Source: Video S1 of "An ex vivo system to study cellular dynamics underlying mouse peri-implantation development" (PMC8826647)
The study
The authors develop a 3D Matrigel-collagen culture for mouse embryos around implantation (from embryonic day 4.5), film them by light-sheet microscopy, and study how embryonic and extra-embryonic tissues interact, including the role of tension in the trophectoderm, the outer cell layer.

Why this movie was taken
It is a test of releasing trophectoderm tension locally. A GFP-Myh9 embryo (grey, non-muscle myosin IIA heavy chain), cultured in gel for 6 h, is cut with infrared laser pulses aimed at a GFP-Myh9-enriched cell-cell junction in the trophectoderm, at the boundary between its polar part (next to the inner cells) and its mural part. The ablated point is marked with an asterisk at 00:00. The left panel shows the whole embryo in section; the right appears to be an enlarged view of its upper right part. Inverted light-sheet microscope, one image every 15 s, clock in minutes:seconds from -02:30 to 20:00. Scale bar 20 µm (left panel).

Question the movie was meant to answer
Do the shape of trophectoderm cells and their myosin signal change after the laser cut, and if so where and when?

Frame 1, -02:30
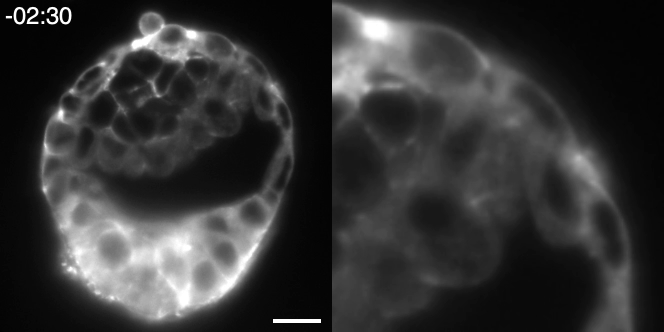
This is a mouse blastocyst about to implant. Its outer epithelium, the trophectoderm, encloses a fluid cavity and the inner cell mass. Polar trophectoderm covers the inner cells, and mural trophectoderm surrounds the rest of the cavity. GFP-Myh9 reports where myosin IIA is, not how hard it pulls. In epithelia generally, myosin II pulls on cortical actin anchored at cell junctions, so neighbouring cells share tension, and in blastocysts cavity pressure also stretches the wall. Actomyosin is known to be enriched at the polar-mural boundary (PMC6686005), and removing the mural trophectoderm is thought to free polar cells to constrict apically (PMC10476174). Cutting one myosin-rich boundary junction tests this locally: recoil would show load, and shortening of the outer, apical surface would show that tension had been holding contraction back.

Before the cut, the epithelium is continuous and the cavity is open. Myosin IIA is concentrated in bright spots where polar cells meet and at junctions on both flanks near the edge of the inner cell mass; the one beside the thin-walled part of the cavity is a plausible target. The trophectoderm there is thin and stretched along the surface, as expected under tension, while the opposite flank has plumper cells and mural cells opposite the inner cell mass are thick, with strong cytoplasmic signal around dark nuclei. Inner cells carry less myosin, mostly at thin borders; the slightly brighter, rounded cells facing the cavity are probably primitive endoderm. One frame cannot show whether these shapes are stable.

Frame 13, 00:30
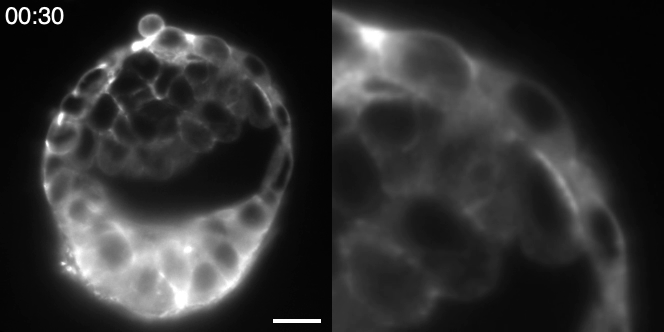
The cut probably released stored tension, and the trophectoderm beside it changed within one 15-second step. Until -00:15 the target junction kept its bright myosin focus and the polar-side cell stayed flat, with its outer surface spanning about 23 µm between its two junctions. At 00:00 the focus is gone, the surface has sunk inward by about 1 µm, the cell's other junction sits about 1 µm closer to the pole, and its elongated nucleus has become oval. By 00:30 the nucleus is only a little rounder. Loss of the focus alone could be bleaching, but bleaching would not reshape a cell, so elastic recoil after losing an anchor is likely. The mural wall farther from the cut does not move, and the cavity stays open, with no sign of gross collapse.

Cells far from the cut, in the inner cell mass and on the opposite flank, also change their outlines in that same step, so the section plane probably shifted slightly and the size of the recoil is uncertain. The change is nevertheless strongest at the cut.

Beneath the cut, an inner cell looks longer, and a sharp myosin line now marks its border with the trophectoderm. Because it appeared in that same step, it is probably existing cortex moved or turned into the plane. Its slight brightening by 00:30 leaves early recruitment possible.

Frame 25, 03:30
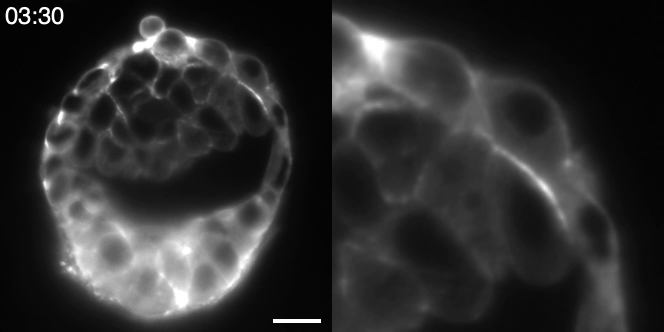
The trophectoderm is now in a slower phase of response: after the instant recoil, the polar cell beside the cut keeps rounding for about two minutes and then holds. Its nucleus goes from oval to nearly round and its outer surface domes outward, rising from about 5.5 to 7 µm above the line between its junctions by 02:00 and staying there, which sharpens the notch with its polar neighbour. The mural-side cell past the cut stays slender, so the relaxation is uneven. Probably cortical tension rounds up a cell no longer stretched from one side, with viscous flow setting the pace.

A small myosin spot is visible by about 01:15 at the surface where the rounded cell meets its mural-side neighbour, perhaps a contact rebuilding its cortex. From about 02:30 the rounded cell's own outer cortex also begins to regain myosin, and its span shortens to about 21 µm by 03:30, so contraction seems to be starting while the cell is still domed.

The myosin line between trophectoderm and the underlying inner cell extends toward the polar side and roughly doubles in signal, strongest around 03:00. This gradual rise favours some recruitment or local concentration, though movement through the optical section could contribute. Inner cells nearest the cut bulge about 4 µm farther into the cavity, narrowing it there while the mural wall stays put. Either displaced inner cells or some fluid loss could do this; the movie reports neither force nor volume. The opposite flank keeps its shape.

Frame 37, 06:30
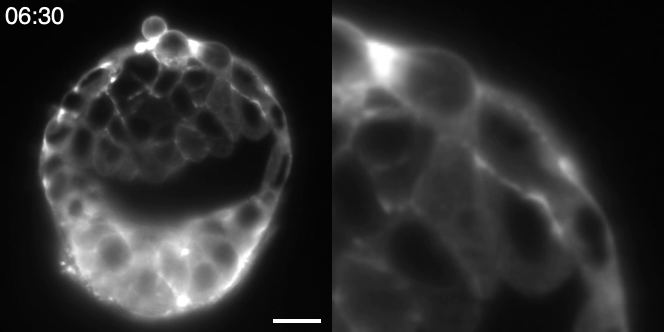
The polar-side cell switches from passive rounding to contraction of its outer, apical surface, while rebuilding its cut junction. From 03:30 to 06:30 the distance between its two surface junctions shortens from about 21 to 19 µm, its outer cortex gains roughly 40% in myosin signal, and its dome sinks until the edge runs smoothly into the mural-side neighbour. The nucleus lengthens along the surface again, but the cell is not being stretched back out, because its outer surface keeps getting shorter. Cortical myosin pulling the bulge down, rather than tension from the neighbours, is therefore the likelier cause. So the rounding was transient, and what follows it looks like apical constriction instead of a return to the original form.

Meanwhile the small surface spot at the cut site grows into a distinct myosin focus, clear by about 05:00. The cell has probably rebuilt a contractile junction and regained an anchor, though the focus alone does not prove load.

The myosin line over the underlying inner cell does the opposite: it fades and becomes kinked, perhaps as myosin disperses and the border slackens. Bright polar spots persist, so general bleaching is unlikely, but drift in depth could contribute. The next polar cell stays rounded and the opposite flank changes little. The polar cap sinks by about half a micrometre and the cavity narrows a little more on the cut side.

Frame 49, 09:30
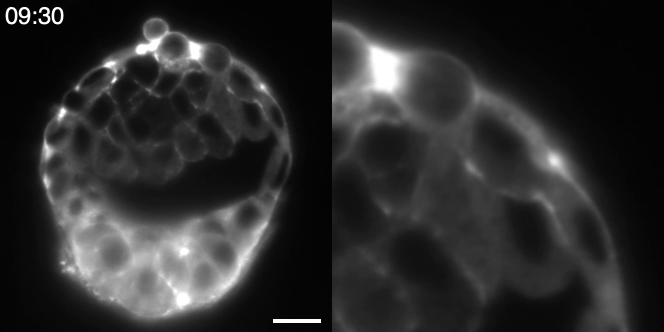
The trophectoderm cell on the polar side of the cut goes on constricting its outer surface and accumulating myosin there. Its span shortens from about 19 to 17 µm as the outer cortex thickens and reaches its brightest level of the movie so far. The focus at its mural-side contact spreads out until about 08:00, while its total signal keeps rising, then becomes compact and brighter. It moves about 1.4 µm toward the pole, whereas the mural wall farther on stays still, so the mural-side cell's outer surface is being drawn out and its nucleus becomes slimmer. Myosin rising where the surface shortens supports active apical contraction, although oblique sectioning could also broaden the cortical band.

The outer edge stays smooth and low, but the cell now bulges inward, its nucleus surrounded by more cytoplasm on the inner side, and the myosin line over the underlying inner cell loses its middle part, leaving brighter ends. A cell that narrows at its outer surface must put its volume elsewhere, and a softened inner border may be yielding to it.

The next polar cell rounds further, nearly to a circle. The top of the polar region sinks by another half micrometre or so, while the opposite flank barely changes, so the constriction remains centred on the cut side.

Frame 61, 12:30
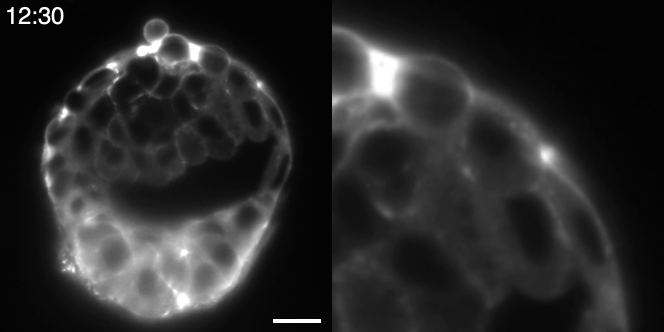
The rebuilt junction keeps gaining myosin while constriction of the polar-side cell slows. The focus brightens gradually and creeps about 1.5 µm farther toward the pole, but the cell's polar junction also moves poleward, so the span shortens only from about 17 to 16 µm. The mural-side cell's outer edge becomes a thin, distinct line trailing from the focus, as if drawn taut. The polar-side cell's outer cortical band becomes patchier, with small bright spots by about 11:45, but it loses little signal overall. The focus therefore probably grows by local recruitment or by a modest flow of cortical myosin, which this movie cannot separate.

This cell's nucleus shifts poleward, leaving cytoplasm beside it. The inner myosin line keeps fading, with its mural-side part nearly lost by 12:30, and the inner cell beneath lengthens.

The next polar cell now reverses its rounding: its dome lowers and cytoplasm appears above its nucleus from about 11:30. Renewed pull through its neighbour could be flattening it, although a tilt or depth shift could contribute. On the opposite flank a junctional focus near the edge of the inner cell mass starts to look stronger. The cavity stays open and narrows slightly from the inner-cell side.

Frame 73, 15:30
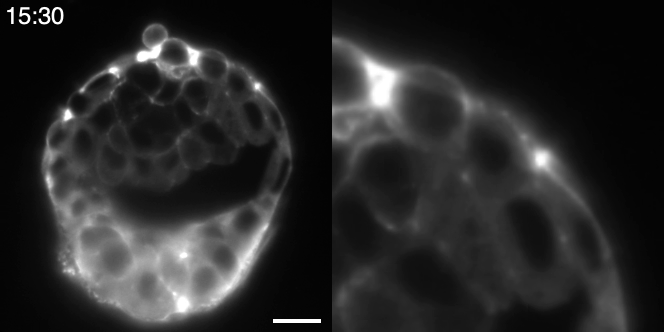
The polar cap as a whole is now sinking toward the cavity, although the cell beside the cut has nearly stopped constricting. The top of the polar region moves inward by about 1.3 µm in these three minutes, more than in any earlier interval after the cut, and the opposite flank moves inward by a similar amount. The mural cells opposite the inner cell mass move only about 0.3 µm, so this is mostly flattening of the cap rather than drift of the whole embryo. Several contracting polar cells together, or some loss of cavity fluid, could produce it; slow tilt of the embryo could add to it. The cavity stays open but is narrower as the inner cell mass descends.

The rebuilt myosin focus grows further and its distance to the next polar junction falls only slightly, to a little under 16 µm. The mural-side cell's outer edge still runs as a thin line from the focus, consistent with sustained pull. On the opposite flank, the junctional focus becomes brighter and more compact.

The polar-side cell's outer cortex, already spotty, loses some myosin signal and from about 14:30 shows small bumps beside the focus. Shortening may be folding excess surface or clustering cortical myosin, though small blebs are also possible. The inner myosin line does not recover; mainly its polar-end spot persists. No second recoil follows.

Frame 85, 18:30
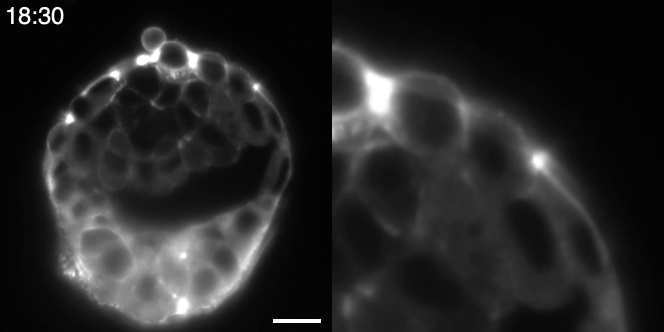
The cell beside the cut is close to a mechanical steady state, but the polar cap is still settling inward around it. The myosin focus stays compact and bright, and the span to the next polar junction holds at about 15.5 µm because both junctions move together. The top of the polar region sinks by about 0.7 µm more, and the opposite flank again moves inward by over 1 µm, while the mural cells opposite the inner cell mass shift by less than 0.2 µm. The cavity stays open and narrows slightly further. Cap-wide contraction or gradual fluid loss would fit this, with slow tilt as the main imaging alternative. The mural-side cell's outer edge becomes a somewhat stronger, continuous line from the focus, probably cortex still under load, though myosin signal alone cannot show tension.

The small bumps on the polar-side cell's cortex have mostly gone by about 17:00, but single bumps are seen again near 17:45 and 18:30. Bumps that come and go fit small blebs, or excess surface being taken up, better than lasting folds.

The inner border's last spot, at its polar end, fades to a faint trace, and the line as a whole is back near its weak level before the cut. Other inner-cell borders dim slightly too, so depth drift may contribute. The next polar cell keeps a cap of cytoplasm over its nucleus, now a little thicker.

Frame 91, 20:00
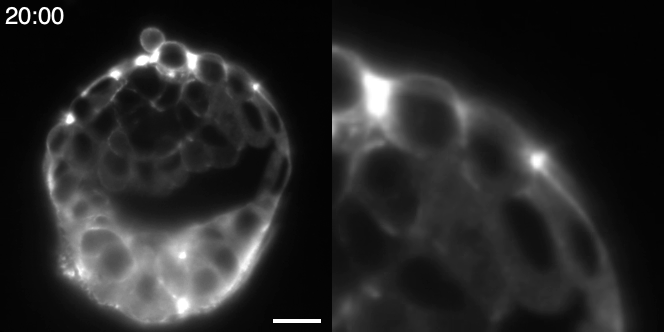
The trophectoderm has reached a near-steady state: reshaping has almost stopped, the polar cap sinks by only about 0.1 µm, and the rebuilt junction stays in place. Its myosin focus remains compact and bright, and the mural-side cell's outer edge still runs taut-looking from it. The polar-side cell loses its last faint cortical bump by about 19:15, so its surface is smooth again. Its contact with the next polar cell looks brighter near the surface, perhaps from modest myosin accumulation, though a small depth change would look similar. A faint streak remains near the polar end of the inner border.

Over the whole movie, then, the cut was followed by fast local recoil and rounding, and then by myosin build-up and lasting constriction of the outer surface of the polar-side cell. Its span between junctions fell from about 23 µm before the cut to 15 µm, most of it between 03:30 and 09:30, and the cell ends more compact and bulging inward. The rebuilt focus carries more myosin than the original one. Meanwhile the polar cap sank about 5 µm toward the cavity, which narrowed in this section, but it did not fold into a pit. Whether the new junction carries its original tension would need a second cut to test.

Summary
The blastocyst's trophectoderm is an epithelium around the cavity and inner cells, and its junctions probably share myosin-generated tension. GFP-Myh9 shows where myosin IIA sits, not how much force it produces. Before the cut, the polar-side cell was flat, spanning about 23 µm. At 00:00 the target focus was lost, the surface sank about 1 µm, and the cell became plump, although a small plane shift in the same step adds uncertainty. It domed until about 02:00 and held that shape to 03:30, while a myosin line marked the border with the inner cell beneath. Then its outer cortex gained myosin, roughly doubling by 09:30, and its outer surface shortened to 19 µm by 06:30 and 17 µm by 09:30, reaching 15 µm at the end. A new junctional focus, clear by 05:00, grew steadily until about 15:30 and moved poleward, drawing out the mural-side cell. The inner line faded. The polar cap sank about 5 µm over the movie, fastest around 12:30-17:00, and the cavity narrowed but stayed open. The simplest reading is release of stored tension, then repair together with apical constriction of the polar-side cell.

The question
Yes: both shape and myosin change after the cut, first beside it. The polar-side cell goes from flat to round by 03:30, then constricts its outer surface by about a third, and stays constricted. The mural-side cell stays slender and is stretched. Myosin is lost from the target at 00:00, appears at once along the inner border and peaks there near 03:00, builds up on the polar-side cell's outer cortex from about 02:30 to 09:30, and returns to the junction above its starting level. This fits the idea that trophectoderm tension restrains apical constriction of polar cells, as inferred from removing the mural trophectoderm (PMC10476174). A cell on the opposite flank did not shorten its outer surface (about 12 µm throughout), which supports a local effect. Cause is only partly answered: there is one embryo, no uncut control, possible depth change, and no direct measure of tension.

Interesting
1. The border between trophectoderm and inner cell carries a strong myosin line at 03:30 that breaks up by 09:30. Inner cells may respond to lost tension, or cortex may have rotated into view. Moderate confidence that the signal is real, low for recruitment; test with volumetric imaging and GFP-Myh9 in only one tissue.

2. The polar cap, including the opposite flank, sinks inward while the mural cells opposite the inner cell mass hardly move, and a focus on that flank becomes brighter and more compact by 15:30. The cap may contract as a whole, or the cavity may slowly lose fluid through the damaged wall; a slower sinking was already visible before the cut. High confidence in the movement in this section, low for its cause; test with uncut and sham-irradiated embryos and a cavity tracer.

3. The next polar cell rounds most around 09:30, after its neighbour has begun constricting, then lowers its dome. Mechanical change may spread with a delay, though tilt could mimic it. Low to moderate confidence; test with membrane-labelled 3D tracking and cuts at different distances, with and without myosin inhibition.

